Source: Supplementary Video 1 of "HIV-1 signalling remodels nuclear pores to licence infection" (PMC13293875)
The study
The authors ask what makes resting human primary CD4+ T cells permissive to HIV-1, comparing cells exposed to infected cells or to CD4-binding beads with controls, and following the viral capsid after entry.

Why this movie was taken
It is the control condition of a live-imaging comparison. A resting T cell was incubated for 1 h with empty 5 µm beads, then challenged with HIV-1 carrying mStayGold-labelled capsid protein (green). Magenta is NucSpot650, a nuclear DNA dye. Live iSIM, single-cell crop; z stacks (21 slices, 0.5 µm apart) every 2 min for 4 h; whether a slice or projection is shown is not stated. A white circle marks a tracked virion. The clock, apparently h:min:s, runs from 00:24:00 to 04:00:00. Scale not stated.

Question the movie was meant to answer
Where does the tracked capsid go relative to the nucleus over time?

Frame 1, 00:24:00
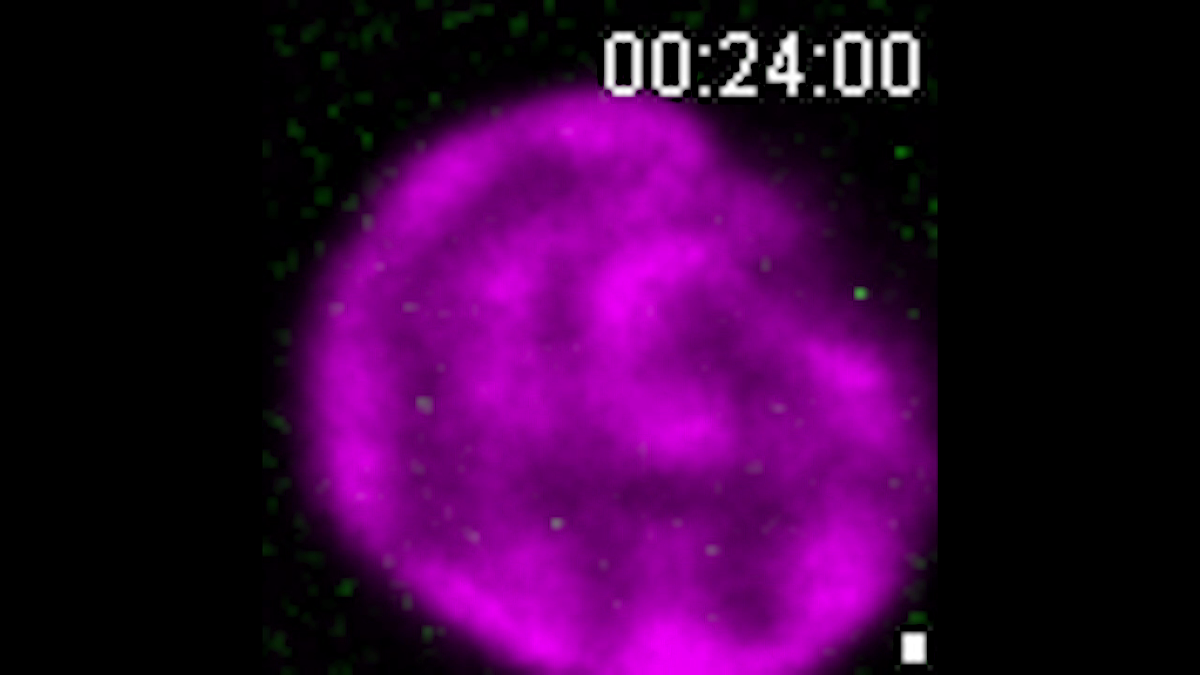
The cell is a resting human CD4+ T lymphocyte, a quiescent cell whose nucleus fills most of its volume, leaving only a thin shell of cytoplasm. The DNA dye shows chromatin packed in dense blocks along the nuclear edge and in a few interior clumps, with paler territory between, as expected for a lymphocyte holding much of its genome as heterochromatin. One flank is indented; in lymphocytes such a notch often houses the centrosome, but nothing here labels it.

After HIV-1 fuses through CD4 and a coreceptor, its capsid carries the viral RNA and enzymes inward. Other work shows that capsids can bind dynein for transport along microtubules (PMC12175901) and that intact or nearly intact capsids can pass through nuclear pores (PMC8619967). Quiescent CD4+ T cells are usually refractory because reverse transcription is blocked (PMC3494655). The experiment asks how far a capsid gets when the cell has met only empty beads. This is the control: the companion Env-bead movie circles its virion at 24 min and 2:24, as its own caption says.

At 24 min no virion is circled here. The strongest capsid-label spot lies just outside the chromatin, beside the indented flank. It is only a point in size, so it might be a virion at the cell surface or in the cytoplasm, or a camera artefact; the membrane is unlabelled. Fainter specks occur both over the nucleus and beyond it, so they are probably noise and not evidence of nuclear entry.

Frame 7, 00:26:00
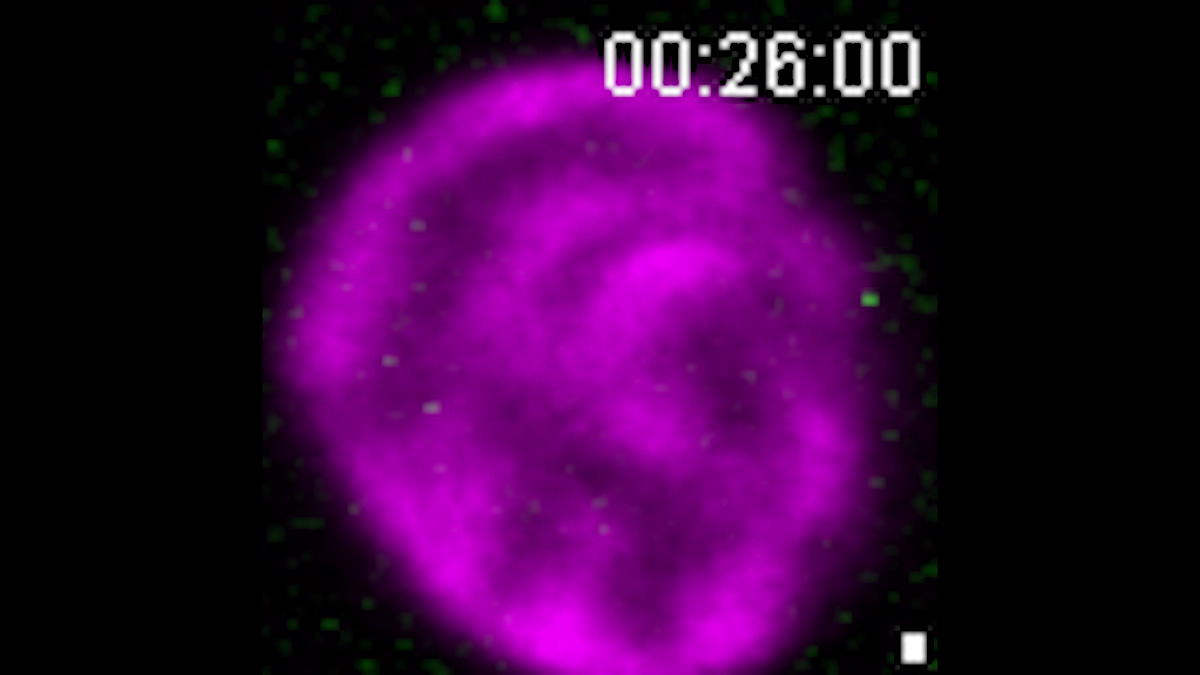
The nucleus turns within two minutes, by roughly 22 degrees, and becomes rounder. The dense chromatin blocks along its edge and the curved interior clump all turn by the same amount, so this is rotation of the whole nucleus and not chromatin reorganising. The notched flank bulges outward while the flank beyond it draws in, so the notch becomes shallow. A resting T cell still has active cortical actin and microtubule motors, which could rock the whole cell or turn the nucleus inside it; with no membrane marker these cannot be separated.

The strong capsid-label spot is probably not a virion. It and a fainter point over the nucleus keep the same spacing and orientation while the chromatin between them turns, so neither rides with the cell; two fixed points of the camera fit best. They shift slightly together because the crop follows the nucleus. The narrowed gap between the flank spot and the nuclear edge therefore reflects nuclear movement, not capsid transport or docking. No virion is circled yet.

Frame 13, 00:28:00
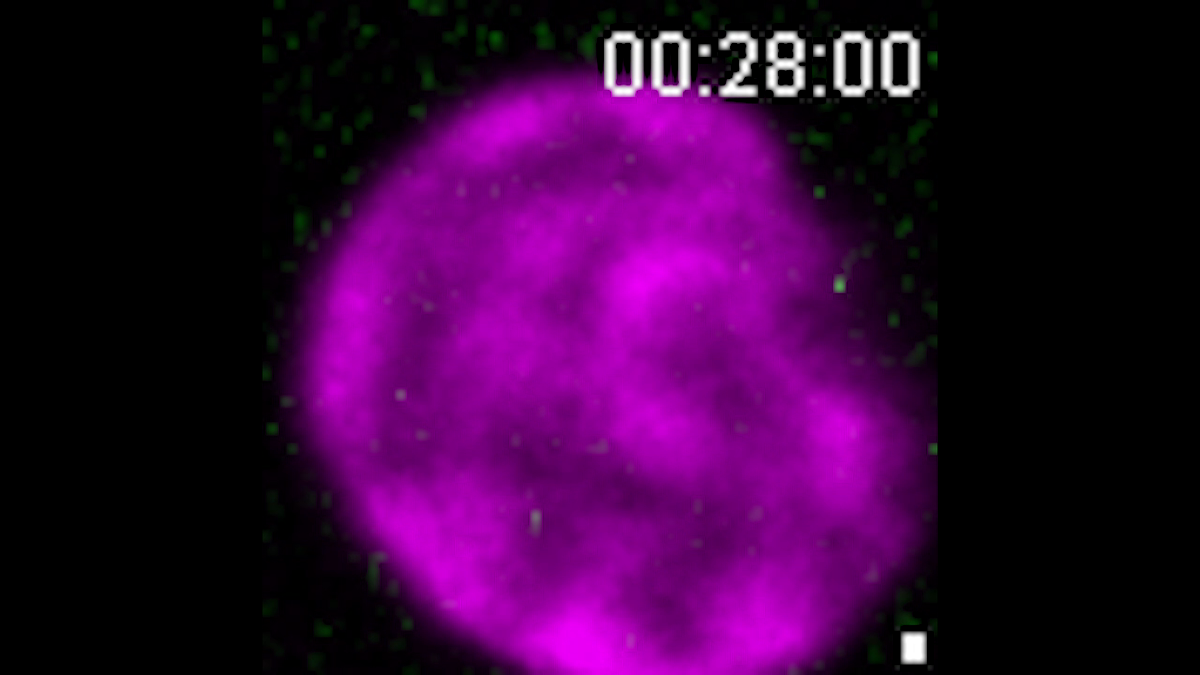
The nucleus turns part of the way back, by about five degrees, and changes shape more than it turns. The flank beside the notch draws back in, re-forming the notch, while the flank just beyond it swells outward and carries its dense chromatin block with it. Interior clumps keep their arrangement, so the shallow notch was transient. Such two-minute reversals suggest a pliable nucleus pushed by cortical actin or by microtubules near the notch, though a tilt or focus change could also alter the outline.

The flank spot appears to step inward by about a twentieth of the nuclear width, but the fainter interior point makes the same step. Their spacing is unchanged, so the step belongs to the crop following the nucleus, which supports fixed camera points over capsids. No convincing virion is in view, and none is circled.

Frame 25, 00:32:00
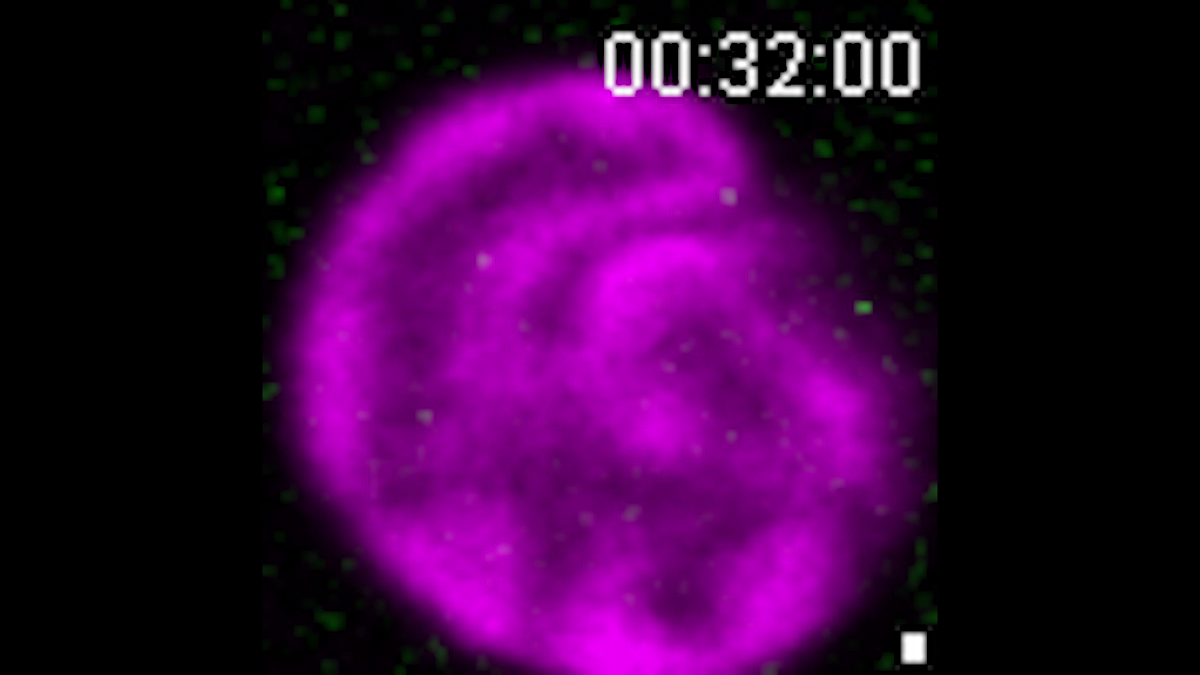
The nucleus turns slowly back by a further seven degrees or so over four minutes, and is probably folding inward at its notched flank or tilting so that an existing fold comes into view. The DNA dye resolves a narrow chromatin-poor channel running in from the notch, faint at 30 min and distinct by 32, with dense chromatin on both sides and a rounded lobe above it. Heterochromatin normally lines the nuclear envelope, so the "interior" curved clump I described earlier may be peripheral chromatin beside this fold. Pressure from microtubules or actin could deepen such a cleft. The chromatin edges also sharpen generally, so a focus change may contribute.

No capsid can be followed. The flank spot dims at 30 min and recovers at 32, still at its constant distance from the interior point, so the fixed points simply flicker. Another spot appears at the cleft mouth only at 32 min, so it cannot be called docking. No virion is circled.

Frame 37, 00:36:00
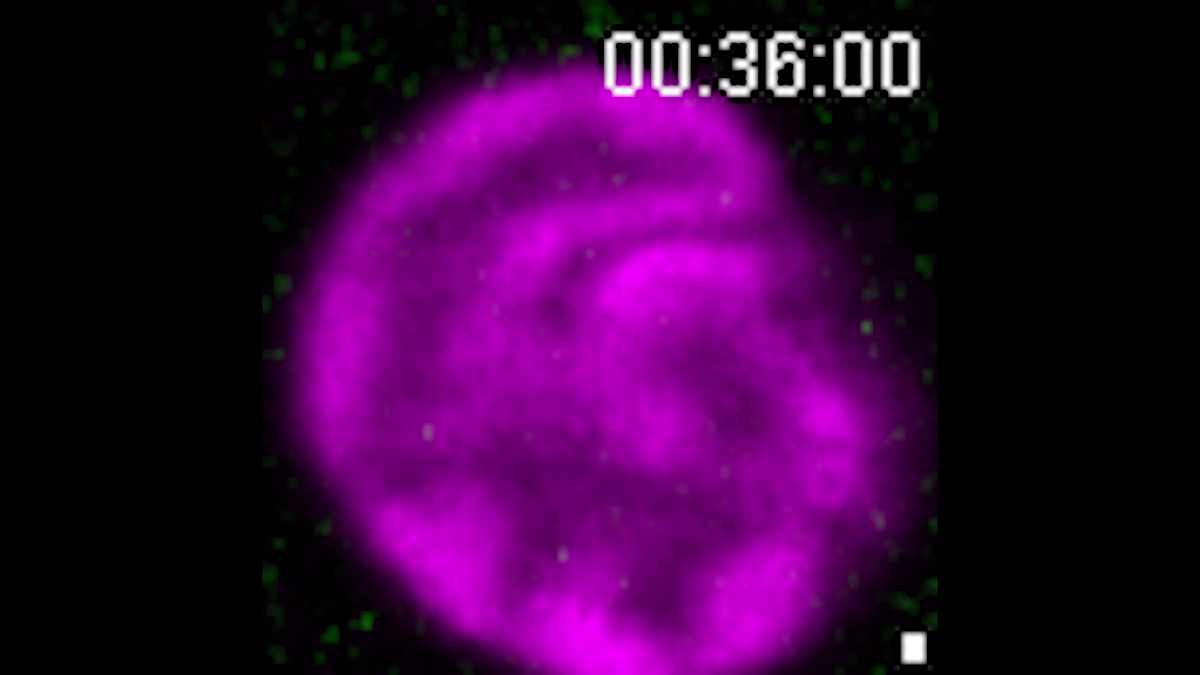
The nucleus turns by about seven degrees between 34 and 36 min, reversing its slow backward turn, and its fold persists, so the fold is probably a real cleft in the envelope and not a passing focus effect. The notch stays open at 34 min; by 36, with the turn, both lips reach farther outward and the chromatin-poor channel between them is longer and straighter. The dense chromatin on either side keeps its arrangement, which suggests that the envelope and its attached heterochromatin move and bend together. Cytoskeletal pressure could do this, though a slight tilt would also lengthen the visible channel. The chromatin block farther along the flank now looks divided, perhaps for the same reason.

The flank spot stays almost in place at 34 and 36 min while the nucleus turns, as expected of a fixed camera point. A weak spot lies at the cleft mouth again at 36 min, near its place at 32, but none is clear at 34, so docking remains unsupported. No virion is circled.

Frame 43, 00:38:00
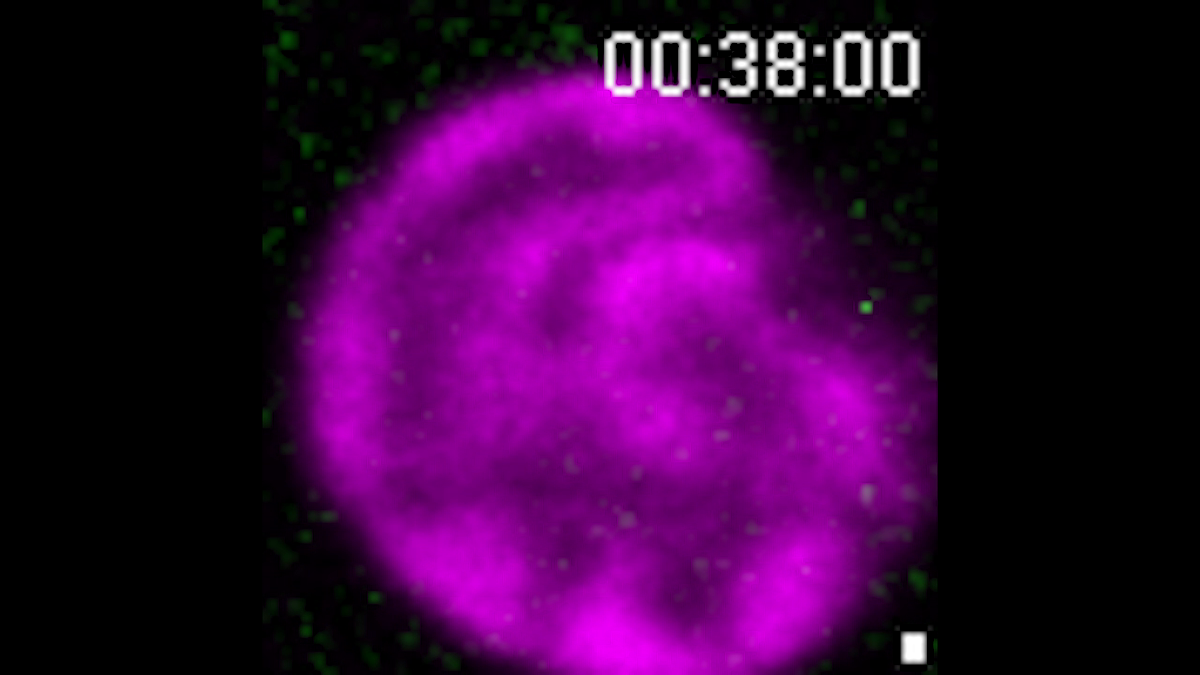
The nucleus turns again, by about six degrees and opposite to its last turn, and changes shape as it does so. The chromatin blocks around its edge and its inner clumps move in the same rotational sense. Meanwhile the notch widens: its upper lip draws back, and the flank on the other side swells outward. The outer part of the chromatin-poor channel loses its sharp borders, but its inner end remains, so the cleft is probably opening or tilting rather than disappearing. The block that looked divided is now one elongated mass, which makes a change of viewing plane the likelier explanation for its split.

The flank spot brightens and shifts slightly along the flank, in the same sense as the chromatin, but only because the crop has moved; it still fits a fixed camera point and says nothing about a particle carried by the cell. More faint specks lie over the nucleus, but they are scattered like noise and do not show entry. No distinct signal persists at the cleft mouth, and no virion is circled.

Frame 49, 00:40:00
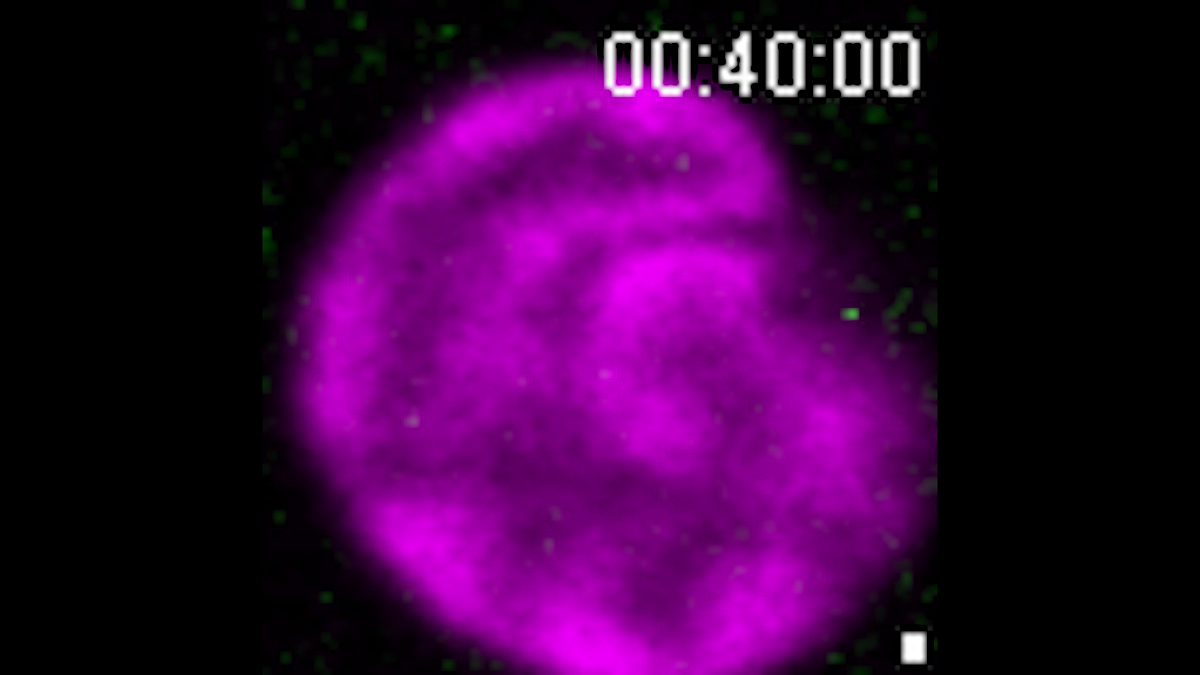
The nucleus turns again, by about six degrees, in the opposite sense to its last turn. The dense rim blocks and the inner clumms turn through the same angle, the inner ones covering less distance because they lie closer to the turning centre. This back-and-forth looks more like rocking by cytoskeletal forces than steady rotation. The cleft also sharpens: the upper lip extends outward again and a distinct chromatin-poor channel reappears beneath it. That supports my view that the fold had opened or tilted rather than disappeared. Chromatin on the opposite flank becomes more diffuse, so some tilt probably accompanies the turn.

The flank spot seems to step into the mouth of the notch, but its interior partner steps with it, so this is movement of the crop and not a capsid drifting inward. The specks over the nucleus at 38 min mostly do not persist in place, consistent with noise. No virion is in view that can be followed, and none is circled.

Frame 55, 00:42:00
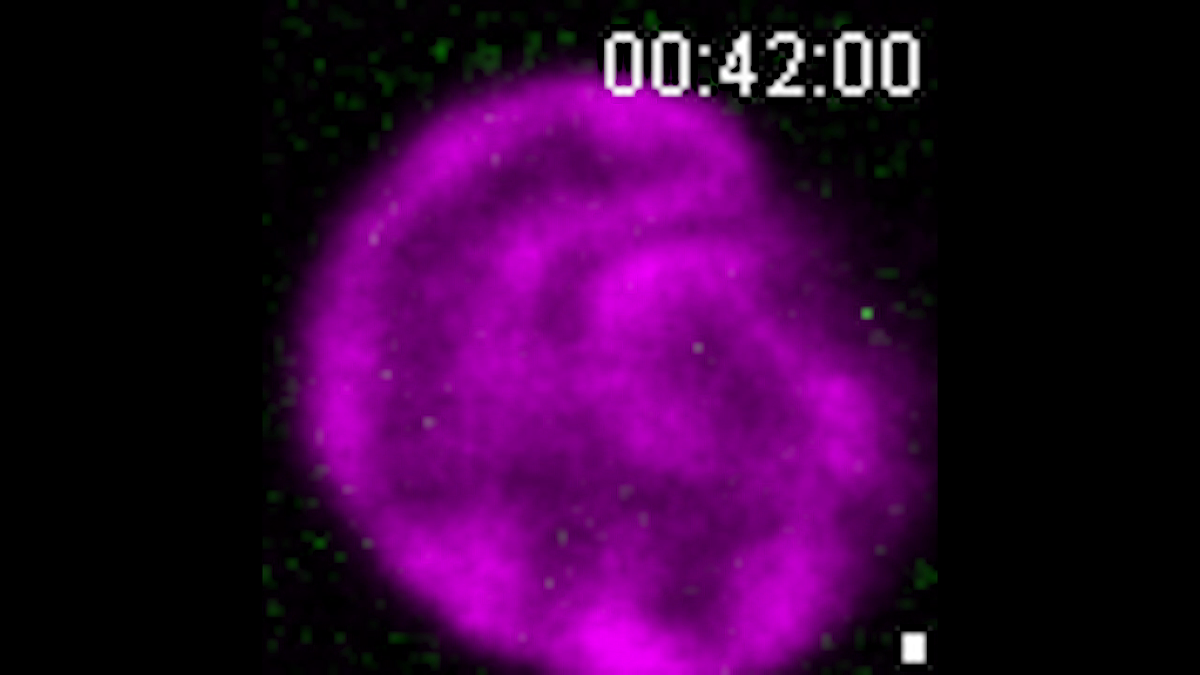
The nucleus turns back, by about six degrees, reversing its previous turn. Rim blocks and interior clumps turn together, which supports rocking over steady rotation. The upper lip of the cleft draws back and the outer channel loses contrast, much as at 38 min, but the inner fold remains. Opening and closing of the notch therefore seems to accompany the rocking, as expected if the nucleus also tilts. Beyond the notch, diffuse chromatin resolves into a compact peripheral block, so tilt is a likelier cause than condensation within two minutes.

The flank spot moves outward again together with its interior partner, undoing the last shift of the crop, so it reports nothing about capsid transport. A new speck over the interior, and another near an earlier speck, do not establish entry. No virion is circled.

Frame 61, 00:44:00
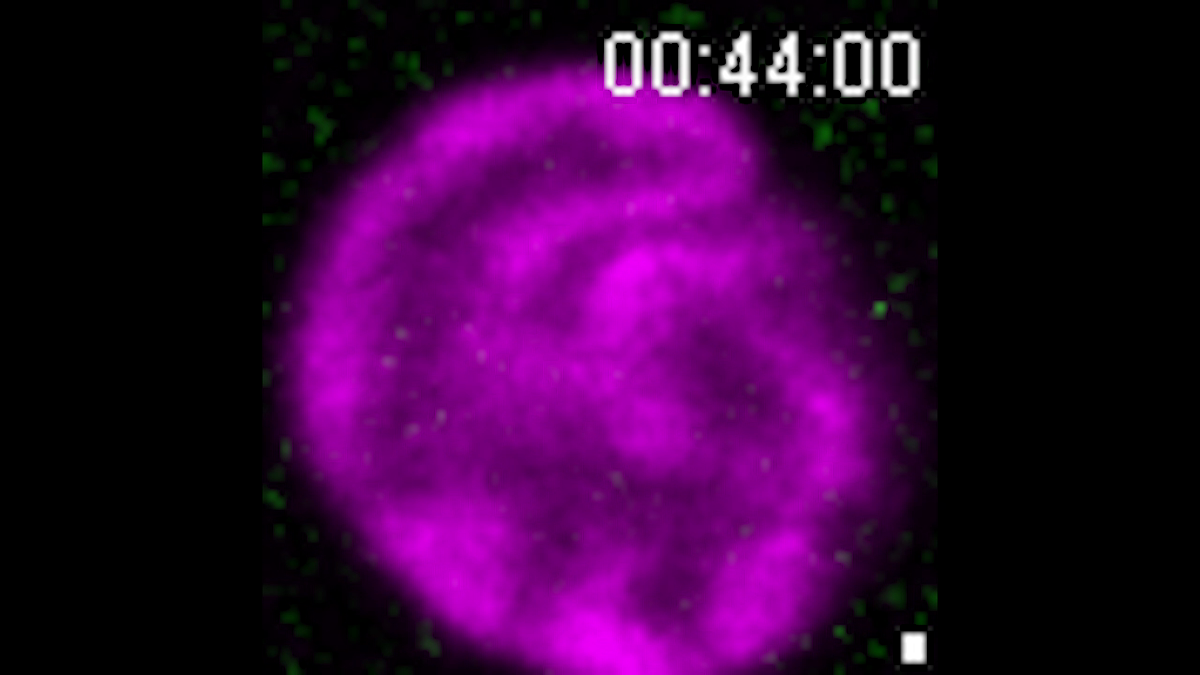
The nucleus turns again, by about three degrees, and the fold at its notch becomes easier to trace inward. Dense chromatin blocks around the rim and the inner clumps turn in one sense, so most of the change is whole-nucleus motion. The pale channel now curves continuously between the arc of chromatin beneath the upper lip and the bright inner clump. A turn in this sense and a clearer fold have coincided before, at 36 and 40 min, which fits an existing cleft being tilted or flexed. Diffuse DNA signal also spreads outward beside the notch while the next flank draws in slightly, suggesting a bulge or out-of-focus chromatin tilting into view.

The flank spot dims and shifts outward, again in step with its interior partner, as a flickering fixed camera point would. The distinct speck over the interior at 42 min is gone, as expected of noise. No virion is circled.

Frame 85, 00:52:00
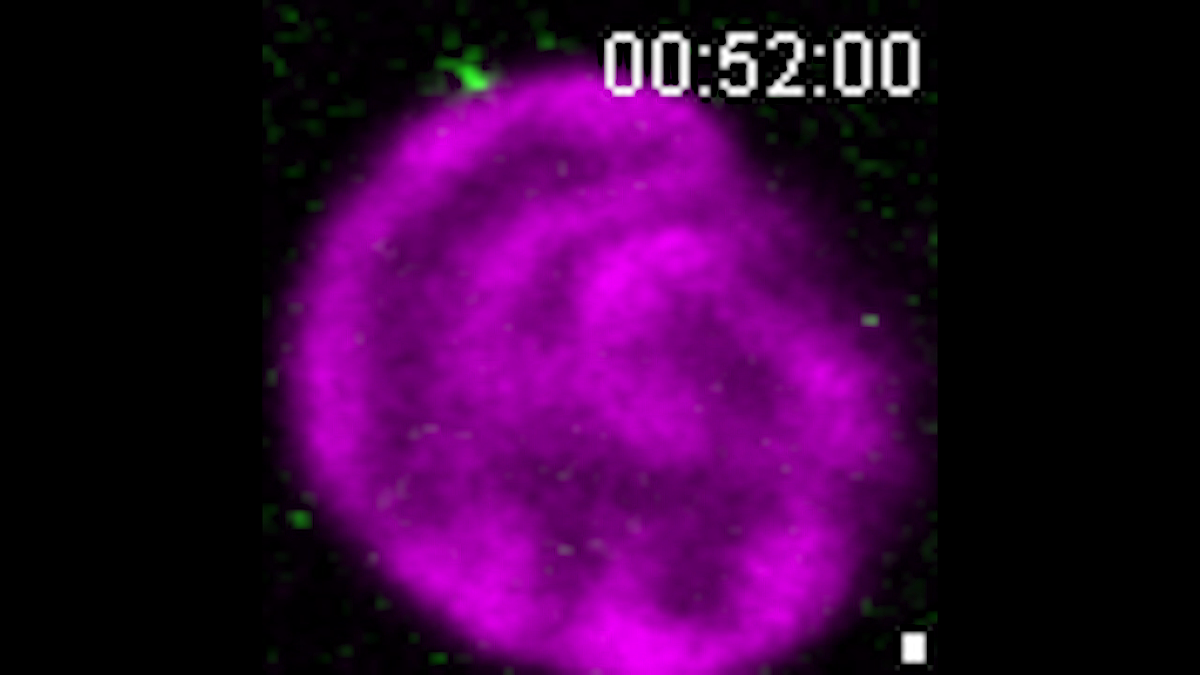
A larger, brighter capsid-label signal has arrived at the nuclear edge about a quarter-turn from the notch, probably a virion or small virion cluster on the cell surface or in the thin overlying cytoplasm. It is absent at 44 min, appears at 46, shifts about five degrees along the rim away from the notch by 48 and then stays, becoming compact and brightest at 52. A particle landing from the medium or drifting into focus fits this sudden start. At 48 min it overlaps the blurred chromatin edge, but it lies just outside again afterwards, so neither docking nor entry is shown. No virion is circled.

The nucleus still rocks: rim chromatin turns about two degrees toward the notch at 48 min, then about ten degrees the other way by 52. The new signal first moves against the chromatin and then holds its place while the chromatin turns, so it is not rigidly tied to the nucleus. The cleft stays distinct until 50, then its upper lip retracts, as in earlier turns of this sense.

Unlike the fixed flank spot, this signal is several times broader and moves relative to the fixed points, as a real particle should.

